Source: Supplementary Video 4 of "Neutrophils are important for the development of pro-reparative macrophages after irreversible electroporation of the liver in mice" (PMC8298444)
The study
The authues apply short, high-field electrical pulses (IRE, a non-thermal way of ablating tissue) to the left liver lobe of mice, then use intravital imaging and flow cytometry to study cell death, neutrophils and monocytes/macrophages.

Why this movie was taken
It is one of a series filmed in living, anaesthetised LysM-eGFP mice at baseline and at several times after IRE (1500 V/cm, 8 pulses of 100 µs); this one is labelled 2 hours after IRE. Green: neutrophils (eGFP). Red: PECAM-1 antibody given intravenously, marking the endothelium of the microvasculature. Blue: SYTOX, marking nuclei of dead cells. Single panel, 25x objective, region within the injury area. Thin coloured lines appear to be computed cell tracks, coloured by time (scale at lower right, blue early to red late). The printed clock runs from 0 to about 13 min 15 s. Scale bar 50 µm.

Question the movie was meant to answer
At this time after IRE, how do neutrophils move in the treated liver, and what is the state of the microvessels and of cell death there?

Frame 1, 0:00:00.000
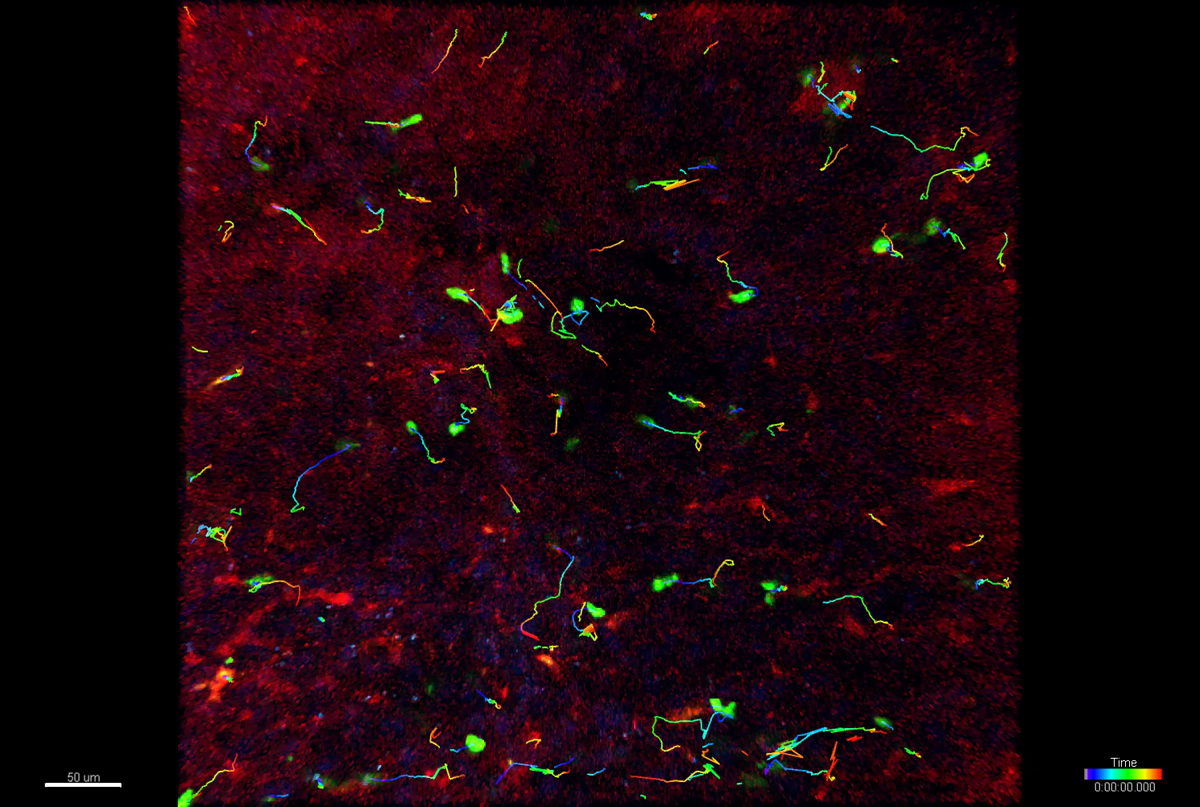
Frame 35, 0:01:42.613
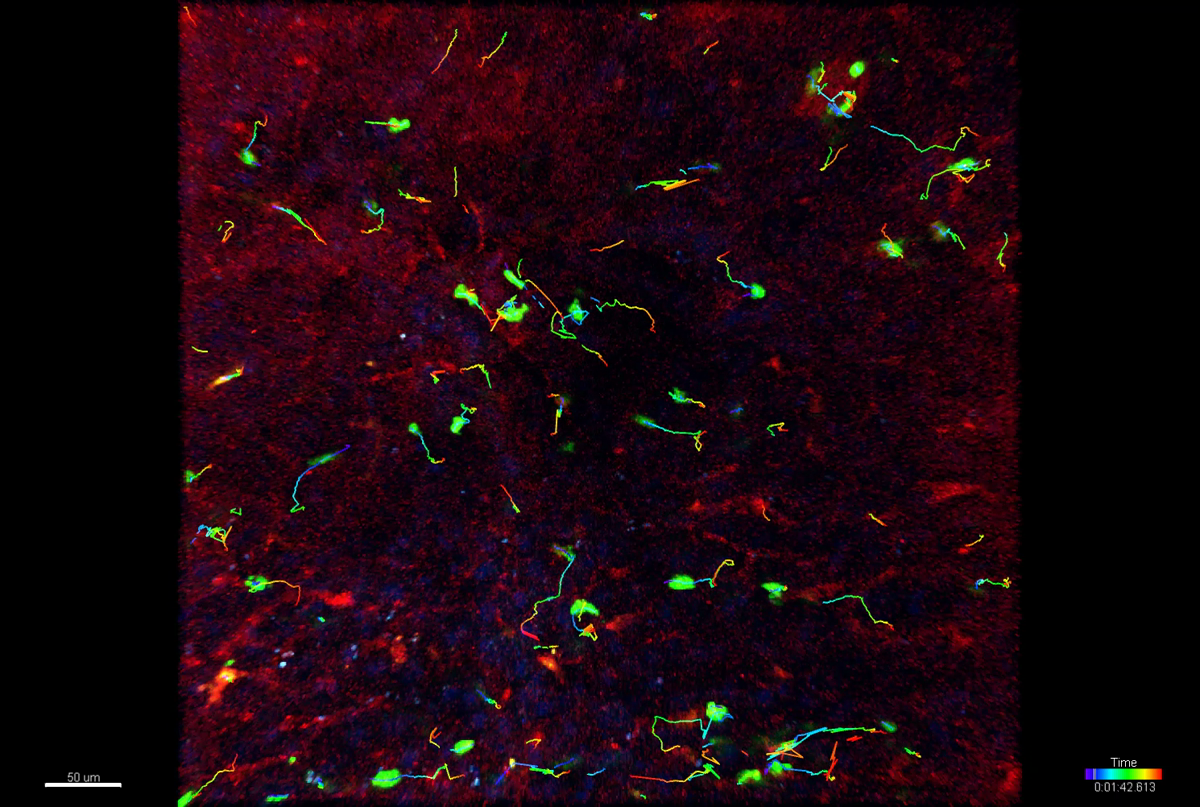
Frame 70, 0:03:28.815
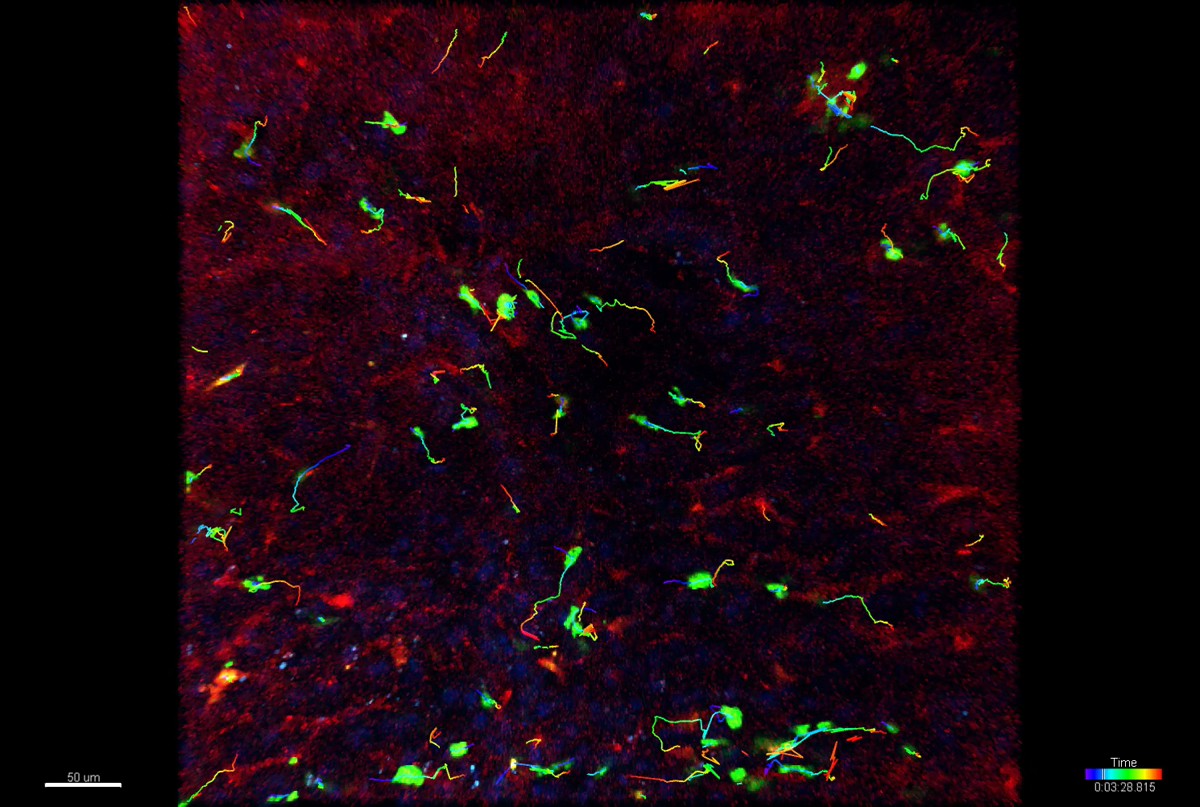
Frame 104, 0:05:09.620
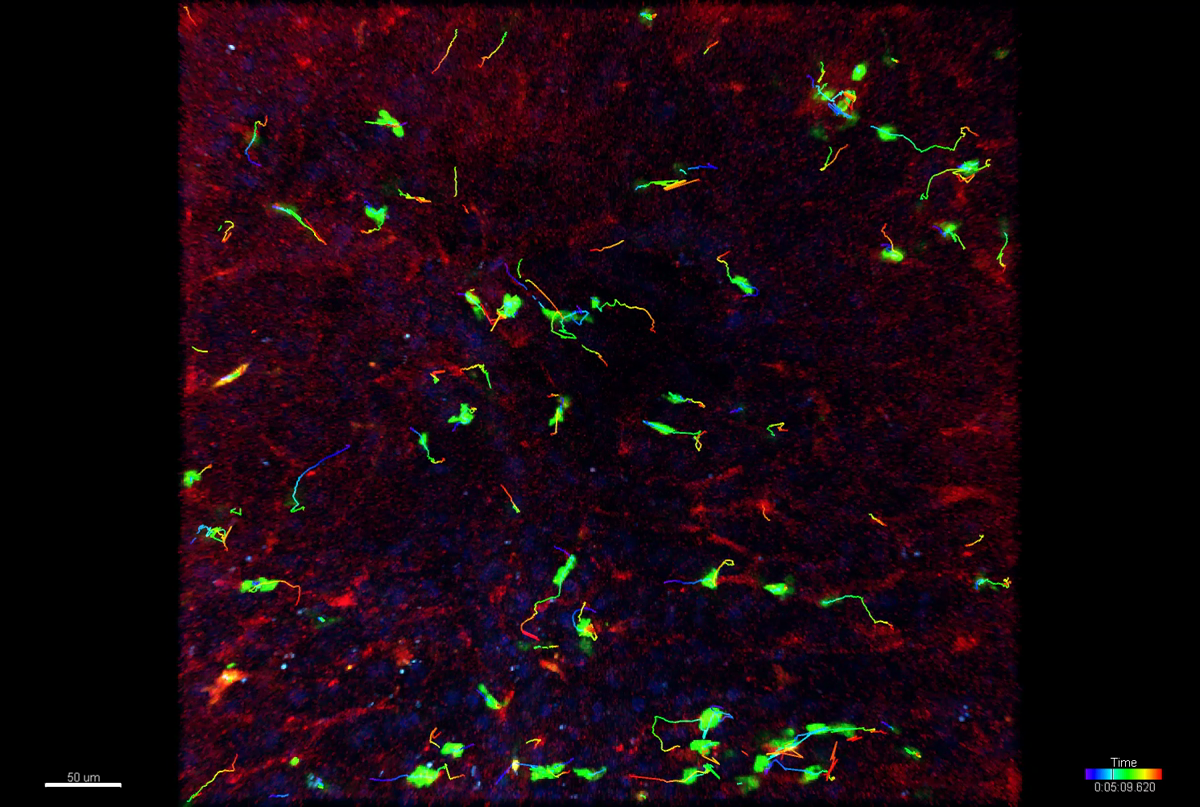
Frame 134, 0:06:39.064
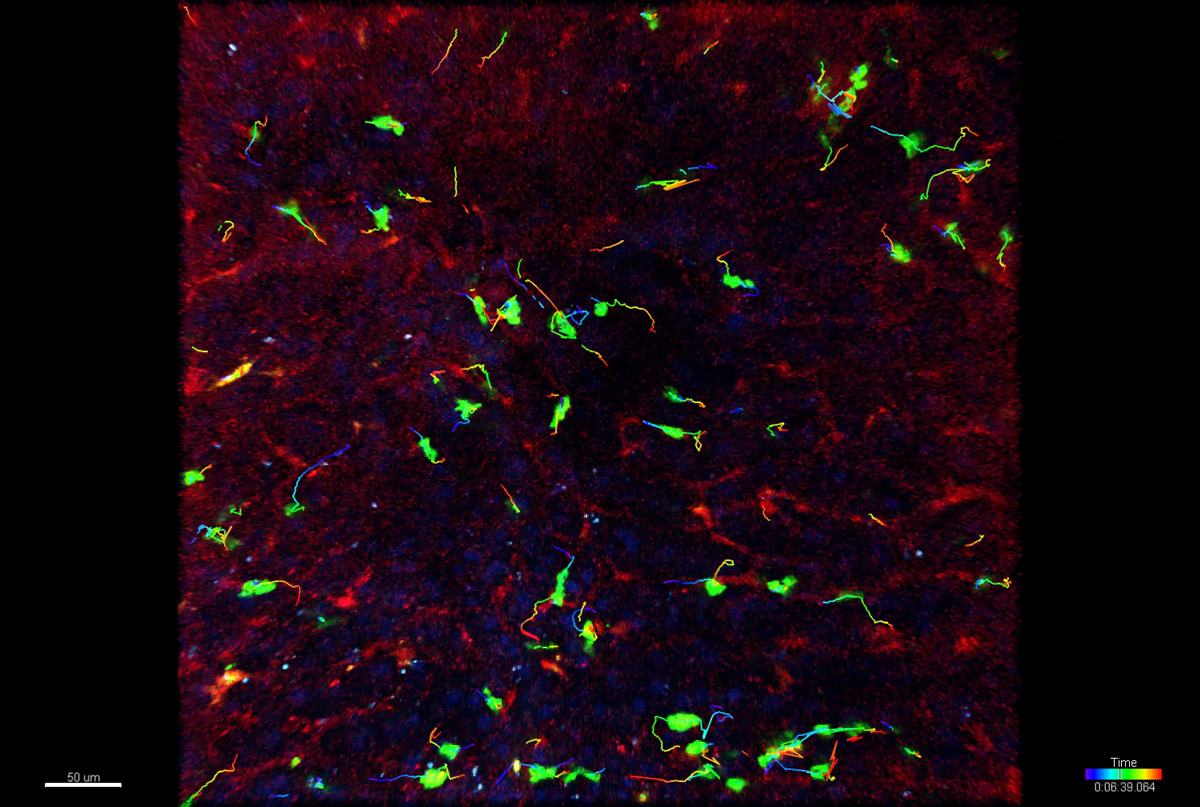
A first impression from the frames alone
Dead nuclei turn over while fixed landmarks persist, which a pure depth shift does not easily explain. Seen: the left-margin eGFP/PECAM-1 bodies stay at nearly the same place throughout. The branched PECAM-1 segment persists once resolved, and several early neutrophils can be followed for minutes. Earlier notes found that only about a quarter of the initial SYTOX-marked nuclei stayed detectable while the total rose about 1.7-fold. Inference: a focus shift that replaced most nuclei should also have replaced more of these landmarks. Some nuclei may really be losing DNA signal (karyolysis, dye loss or bleaching) while others become newly permeable, so the dead population at 2 h could be dynamic under a nearly steady count. Larger vertical extent of the landmarks, or noise in the early nuclear detections, are simpler alternatives.

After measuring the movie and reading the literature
Focus drift, not disappearing dead nuclei
Dead-cell nuclei seem to be replaced during this 13-minute movie of injured mouse liver (about a quarter of the first set remain), but the blood-vessel pattern is replaced at the same pace, so the microscope focus probably slid to a different tissue layer.

The one test that would settle this, depth registration of the original z-stack, cannot be run on a rendered movie, so the cause below is inferred.

Two hours after irreversible electroporation the field holds several hundred SYTOX-positive nuclei among PECAM-1-marked sinusoids. The first reader argued that nuclei are replaced while landmarks stay, so dead nuclei may be losing their DNA signal.

The first half is right: 25% of 252 early nuclei have a late partner, while the count rises to 537, and the early detections repeat at 94% between halves of the data. The second half is wrong as a general statement. Counted alike, only 18% of 440 early PECAM-1 maxima survive. The branched segment right of centre is nearly absent at the start (0.11 correlation with its final form). Vessels and nuclei lie in different places, yet are replaced in lockstep, interval by interval (r about 0.98), also outside the shared jump at frames 157-220. Two double-signal bodies at the left margin do stay, but about 15% of both nuclei and vessel objects span the movie.

Branching blue filaments also emerge late in the lower-left corner. With 920 nm excitation collagen second-harmonic light would fall at 460 nm, and the liver capsule is seen that way. I infer that the imaged layer slid toward the capsule.

Evidence against me: if the drift were uneven, nuclei should last longest where vessels last longest. In this movie they do not (rho 0.07, 0.02, -0.12), though S5 shows that link in 3 of 3 intervals. A uniform field-wide shift would explain the null result, but that is not shown.

Comparison movies: at 1 h (S3) 68% of blue and 74% of red objects persist while the blue count doubles, new labelling with little loss, as Fig. 1b implies; at 4 h (S5) nuclei persist better than vessels, 64% against 52%. So 0 of 2 movies with many nuclei show strong selective loss. S2, at 30 min, goes the other way: 10% of 208 small blue puncta persist against 33% of 530 red maxima, while the image dims. Focus, bleaching and true loss cannot be separated there. S1 and S6 have no SYTOX signal to test.

I found no mention of drift, depth or nuclear turnover in the paper passages read. Axial motion as a source of false dynamics is known. The finding is therefore most likely an artefact. Minor gain or loss of nuclei remains possible, and the rise in nuclei in this one movie should not be read as a death rate.

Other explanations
1) True SYTOX turnover (karyolysis, dye loss) as main cause: about 5%. For: nuclei fade; the local test is null; S2 excess loss. Against: requires PECAM-1 structures to be replaced at the same rate and moments; S3 and S5 lack it.
2) Photobleaching as main cause: about 2%. Against: blue brightens and counts double. In S2, where blue falls, bleaching is not excluded.
3) Noise in early detections: about 1%. Against: 0.94 repeatability. For: faint nuclei survive less (0.16 vs 0.35), yet the brightest quartile still loses 65%.
4) Lateral drift or deformation: about 4%. Real 4-7 px drift lowers uncorrected survival to near chance (0.09-0.15), 0.25 after correction; residual non-rigid motion untested.
5) Some genuine new death added to the shift: compatible, about 50%. For: blue count up 1.87-fold, red 1.11-fold. Against: a brighter, shallower view would do the same.

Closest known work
Nearest: PMC7187339 (opened by keyword), a review of motion artefacts in multiphoton intravital imaging: XY or axial disturbances can give false positives in dynamic analysis. Same kind of artefact; left over here is only that it affects this movie's nuclei and vessels, which is a note on one file, not new biology.
PMC5614464 (opened by keyword): second-harmonic imaging of mouse liver capsule collagen; supports the filament identity; ex vivo.
PMC5117758 (opened by keyword): IRE time course; pyknosis from 90-120 min, karyorrhexis at 6-7 h; no minute-scale nuclear loss in the passages read.
PMC8298444 (source, opened): bracketed SYTOX rise and plateau.
Searches 27, 34, 35 gave no title or opening on fading SYTOX nuclei in liver; those papers not opened.

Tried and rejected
Uncorrected survival put both channels at chance by the end; replaced by drift-corrected values. First drift script failed on an argument. Tile persistence of red and blue patterns agrees early (rho 0.75), weakly later (0.30, p 0.075; 0.34, p 0.042), and per-nucleus local persistence does not follow red: no tilt or local drift is claimed. S2: blue step losses 0.65 and 0.57 against red 0.38 and 0.29; from the third window 0.50 vs 0.60 kept; the whole image dims at the same time (red mean 46 to 29.5), so focus, bleaching or true loss cannot be told apart. S3: first step also loses more blue (0.40) than red (0.21), but by the last window 68% of those early objects are found, so that loss was temporary. Sharpness of the early nuclei did not predict survival monotonically (0.25, 0.32, 0.20). The 17 constant blue maxima of S1 are taken as overlay remnants. Shift in micrometres not estimated: layer thickness is not given.

